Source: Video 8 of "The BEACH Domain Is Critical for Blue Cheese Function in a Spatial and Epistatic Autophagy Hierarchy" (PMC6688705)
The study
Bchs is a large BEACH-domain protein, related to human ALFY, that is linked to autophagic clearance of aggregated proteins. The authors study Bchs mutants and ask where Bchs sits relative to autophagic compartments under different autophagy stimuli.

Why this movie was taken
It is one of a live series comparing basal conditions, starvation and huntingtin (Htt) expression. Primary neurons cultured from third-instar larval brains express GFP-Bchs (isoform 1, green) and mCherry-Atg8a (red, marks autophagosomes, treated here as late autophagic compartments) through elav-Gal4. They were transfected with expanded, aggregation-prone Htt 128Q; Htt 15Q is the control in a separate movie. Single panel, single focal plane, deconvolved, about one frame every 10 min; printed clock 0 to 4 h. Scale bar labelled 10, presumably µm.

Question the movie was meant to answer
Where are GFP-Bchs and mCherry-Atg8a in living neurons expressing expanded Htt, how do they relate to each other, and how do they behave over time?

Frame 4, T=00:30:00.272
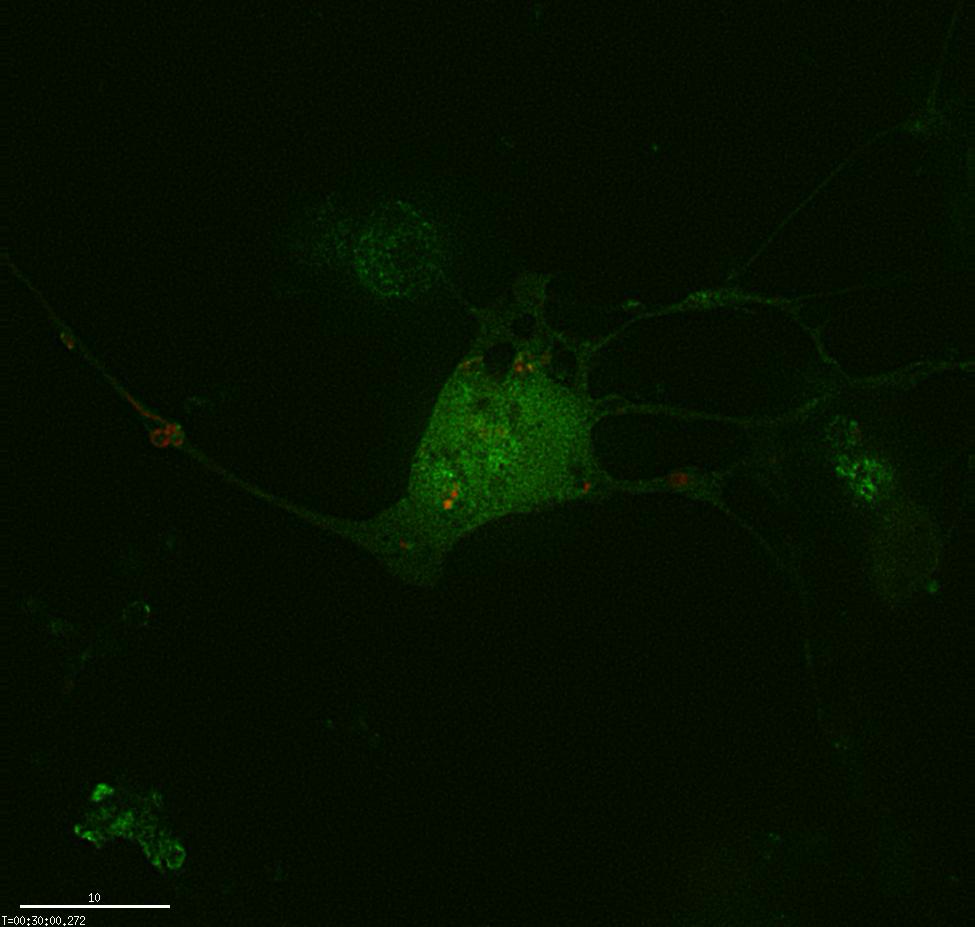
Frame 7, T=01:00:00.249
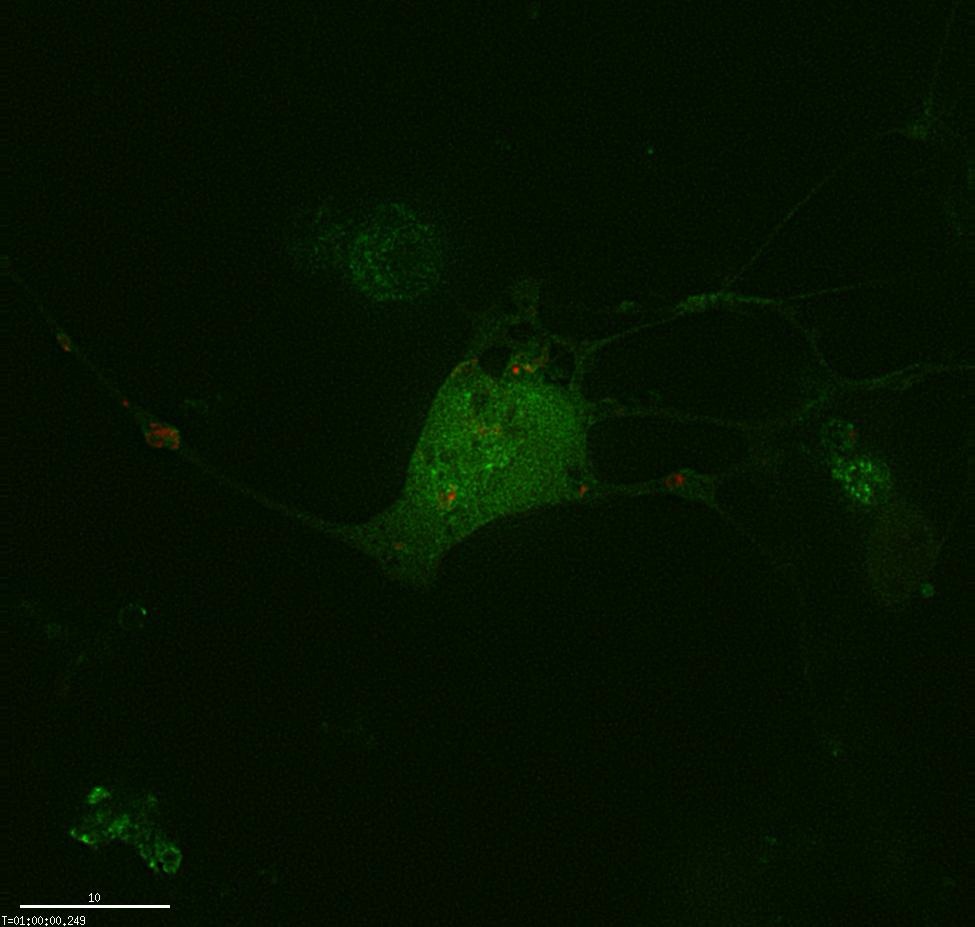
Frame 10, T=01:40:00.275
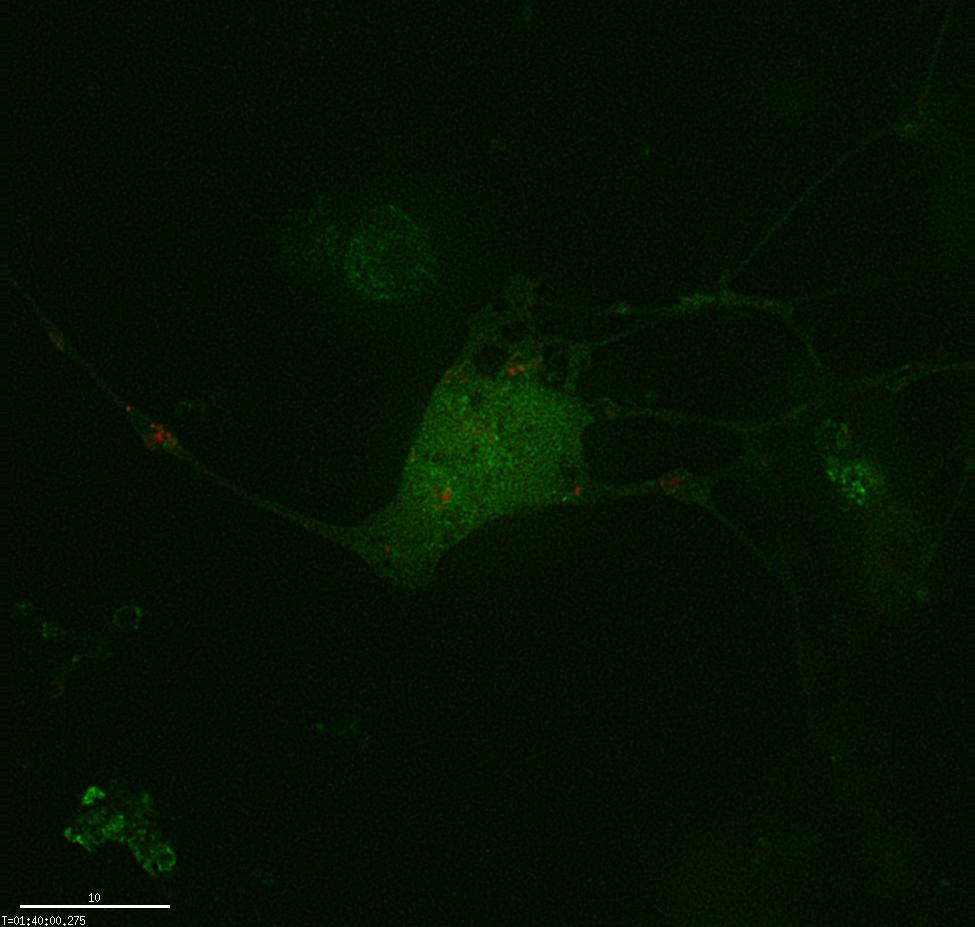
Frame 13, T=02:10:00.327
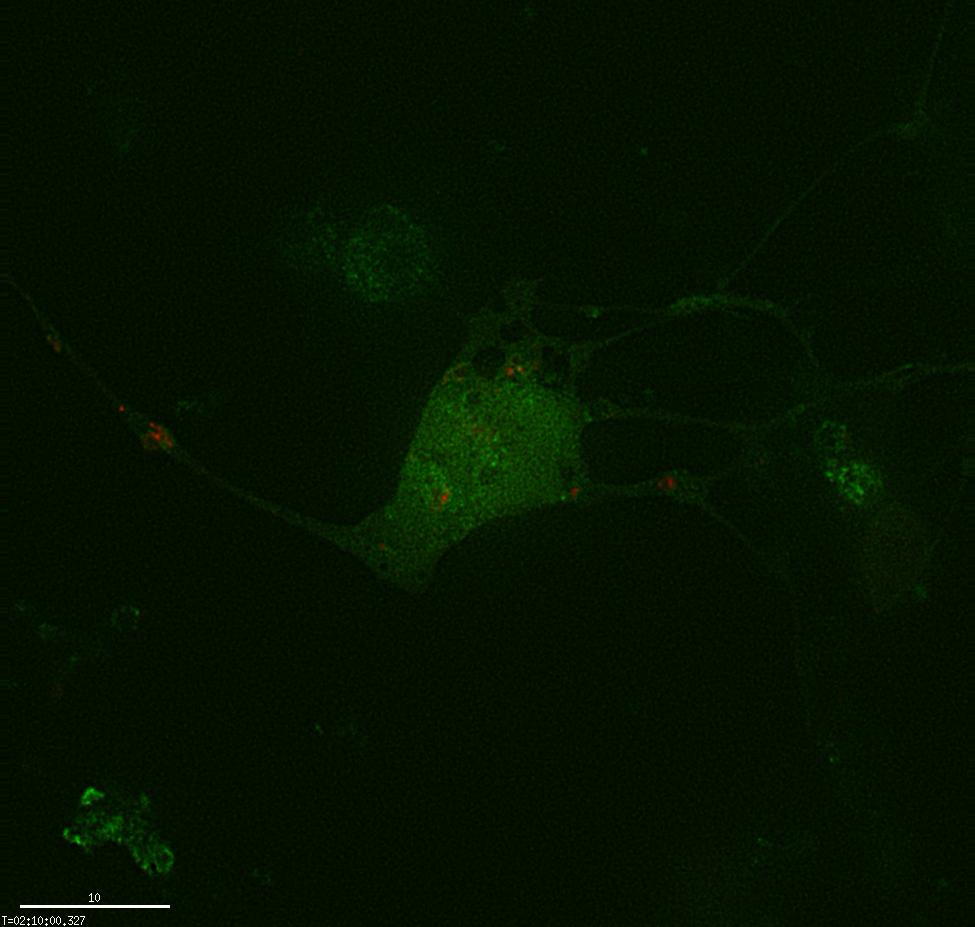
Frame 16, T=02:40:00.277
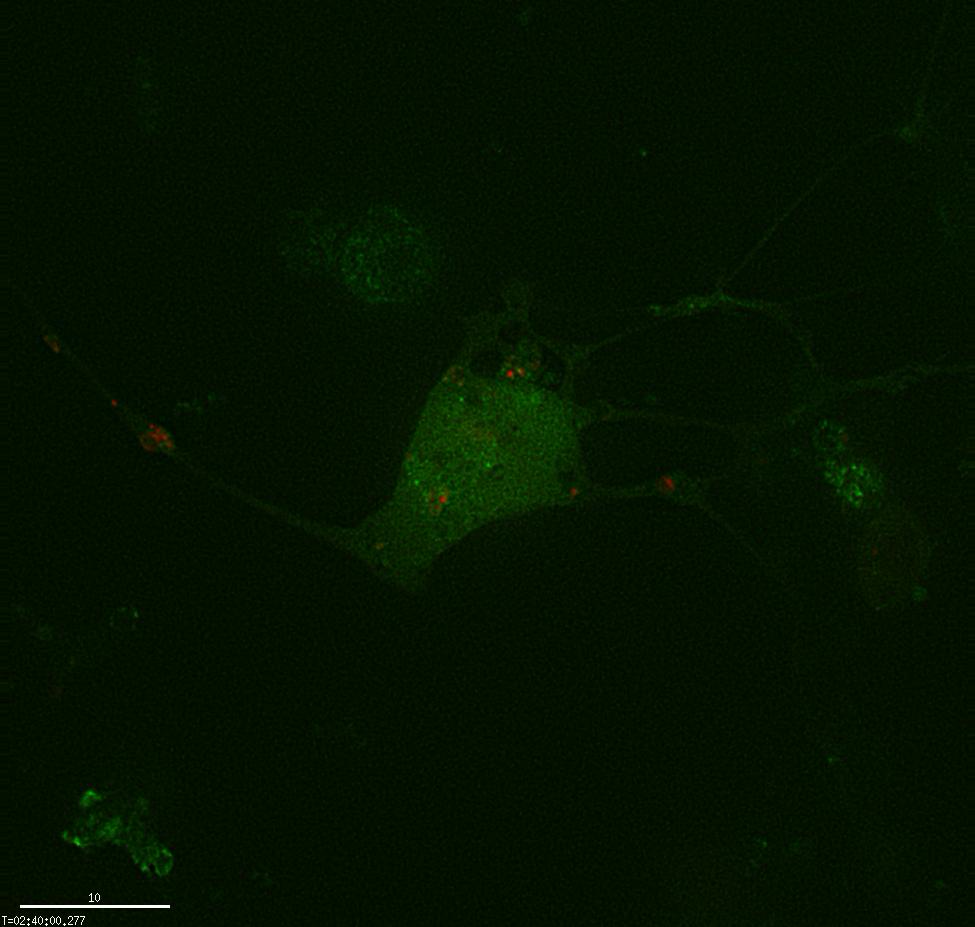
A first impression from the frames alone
A parked neurite autophagic compartment extends an Atg8a-positive process, then a lasting satellite sits where its tip was. Seen: a faint trace appears at about 0:20. A roughly 3 µm Atg8a extension points away from the soma at 0:30, reaches about 4 µm at 0:40, and is a brighter 2 µm rod at 0:50. A separate Atg8a spot is present at 1:00, draws in to about 2.6 µm from the parent's centre by 1:40, then moves out and stays near 4 µm. Known: autolysosomes elsewhere form tubules that are cut during lysosome reformation. Inference: the order suits tubule scission in a neurite far from the soma, with the product kept nearby. Atg8a on the tubule would be notable, because reformation tubules are usually described as poor in LC3. A separate autophagosome arriving between frames, or a tubule that never broke, remains possible.

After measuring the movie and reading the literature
Neurite autophagy organelle extends tubule, then leaves satellite
In one cultured fly neuron, a stationary recycling organelle in a neurite put out a thin Atg8a-marked tubule for about half an hour; ten minutes later the tubule was gone and a small round body sat where its tip had been and stayed for three hours.

What cannot be tested here comes first: no frame catches a break, no lysosomal marker was imaged, and this is one event in one cell, with none in the 3 other Atg8a movies inspected.

The observation itself holds. A stationary, multi-lobed Atg8a compartment sits in the long left neurite. At 10 min the neurite is visible and empty on its distal side. A faint line appears at 20 min, lengthens until its tip is about 5.3 µm from the parent's centre at 40 min, and at 50 min is a brighter, shorter rod with its tip at 3.3 µm and a bead at its base. At 60 min a round spot lies 0.16 µm from the last tip. It moves in to 2.6 µm at 1:50, goes back out, and stays near 4 µm to the end. Drift was removed, and a control distance moves only slowly.

I tested continuity against a null. The brightest route from tip to parent never falls below 20 in frames 4-6; the same routing gives 1-7 in every frame without a tubule. Between satellite and parent it is 1-7 in 18 of 18 frames.

The best reading is a tubule that grew, partly retracted and broke, leaving a fragment with perhaps a quarter to a third of its signal. Against this, the line skirts the parent's upper edge, so a separate elongated organelle that rounded up is possible. Dim puncta also come and go between frames on the soma side, so chance arrival is possible, though none is as bright as the satellite. Brightness cannot settle it, because focus and whole-field signal change at the same times.

It cannot be tied to expanded huntingtin. The basal movie has an Atg8a rod on a neurite compartment, without a satellite. The 15Q movie has a faint nearby body without a tubule. The starvation movie was surveyed less closely.

The source paper pictures the event: Supplementary Figure S9H arrows this compartment and shows the line, then the spot. Its text discusses only Bchs-Atg8a coincidence, as does Figure 6.

The first reader thought Atg8a on the tubule notable. In fly muscle, the same reporter decorates lysosomal tubules that extend, retract and undergo fission. Neuronal autolysosome tubules are described in worm and mouse. What remains is the sequence in a fly neurite with the product kept nearby for hours: one clean example of a known kind. Fast z-stacks with Atg8a plus Lamp1 or Spinster, and a dynamin block, would settle it.

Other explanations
1. A separate elongated organelle (autophagosome, phagophore, Atg8a-coated mitochondrion) lying against the parent, then rounding up: about 15%. For: the line skirts the parent's edge; the rod compacts before the spot appears. Against: unbroken signal to the parent in frames 4-6 while the tip moves from 3.9 to 5.3 to 3.3 µm.
2. Full retraction plus an unrelated arrival within 10 min: about 12%. For: dim puncta (peak 15-21) do appear and vanish between frames on the soma side, e.g. near (218, 467) in frame 3 and frames 10-12, so organelles can come and go unseen. Against: the 0.16 µm match; no other free-neurite punctum in the measured band exceeds peak 24, against 54-111 for the satellite; its later motion is slow.
3. Unbroken tubule with a bulbous tip and an invisible neck: about 6%. Against: gap minimum 1-7 in 18 of 18 frames. A very thin or Atg8a-free neck cannot be excluded.
4. Focus, drift, bleed-through or motion streak: about 2%. The neurite was visible without a tubule in frame 2 and in frames 9-14; the line recurs over successive 10-min frames; red-green correlation on the ridge is 0.40-0.46 in frames 4-5 but 0.09 in frame 6.

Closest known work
Nearest, PMC4574298 (eLife 2015, opened, passages): Drosophila muscle; mCherry-Atg8a co-localises with Spin-GFP lysosomal tubules, which extend, retract, fuse and undergo fission live. Same: organism, reporter, Atg8a on tubules, fission. Differs: muscle network, not a single neurite compartment; no product followed for hours in the passages read.
PMC10002637 (RME-8/DNAJC13 preprint, opened, passages): worm touch neurons and mouse cortical neurons; tubules from LGG-1/LC3-positive autolysosomes, some in the soma-proximal process; wild-type worm somata show tiny transient processes; control mouse tubules average under 4 µm; LGG-1 was weak in tubules of rme-8 mutants. Differs: LMP-1/LAMP1 tubules; no lasting satellite in the passages read.
PMC6697732 (WHAMM; search opening only) and PMC8632344 (PI4K2A/spg11; search opening only): autolysosome tubulation on starvation, not opened.
Left as new: the sequence in a fly neurite, with an Atg8a-positive product remaining 2.6-4 µm away for 3 h. One event.

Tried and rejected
Drift: about 18 px, shared by soma and debris; removed. Focus: changes at frames 1-2 and 9; the satellite's peak jumps 54 to 92 between frames 8 and 9 together with that change, so its brightness history is not interpretable. Parent mass balance: rejected; parent red goes 22.3k, 24.6k, 24.5k in frames 5-7 while the whole field goes 351k to 376k. It shows no independent gain from retraction. Automatic tubule masks broke (0.39 µm in frame 3, 1.93 µm in frame 5); tip positions used instead. Htt specificity: rejected, a basal movie has an Atg8a rod. Within this cell, other compartments show no clear long tubule plus satellite. Novelty of Atg8a on tubules: rejected by a check. Literature: ten searches used; an eleventh was refused, so absence from print is weakly tested.

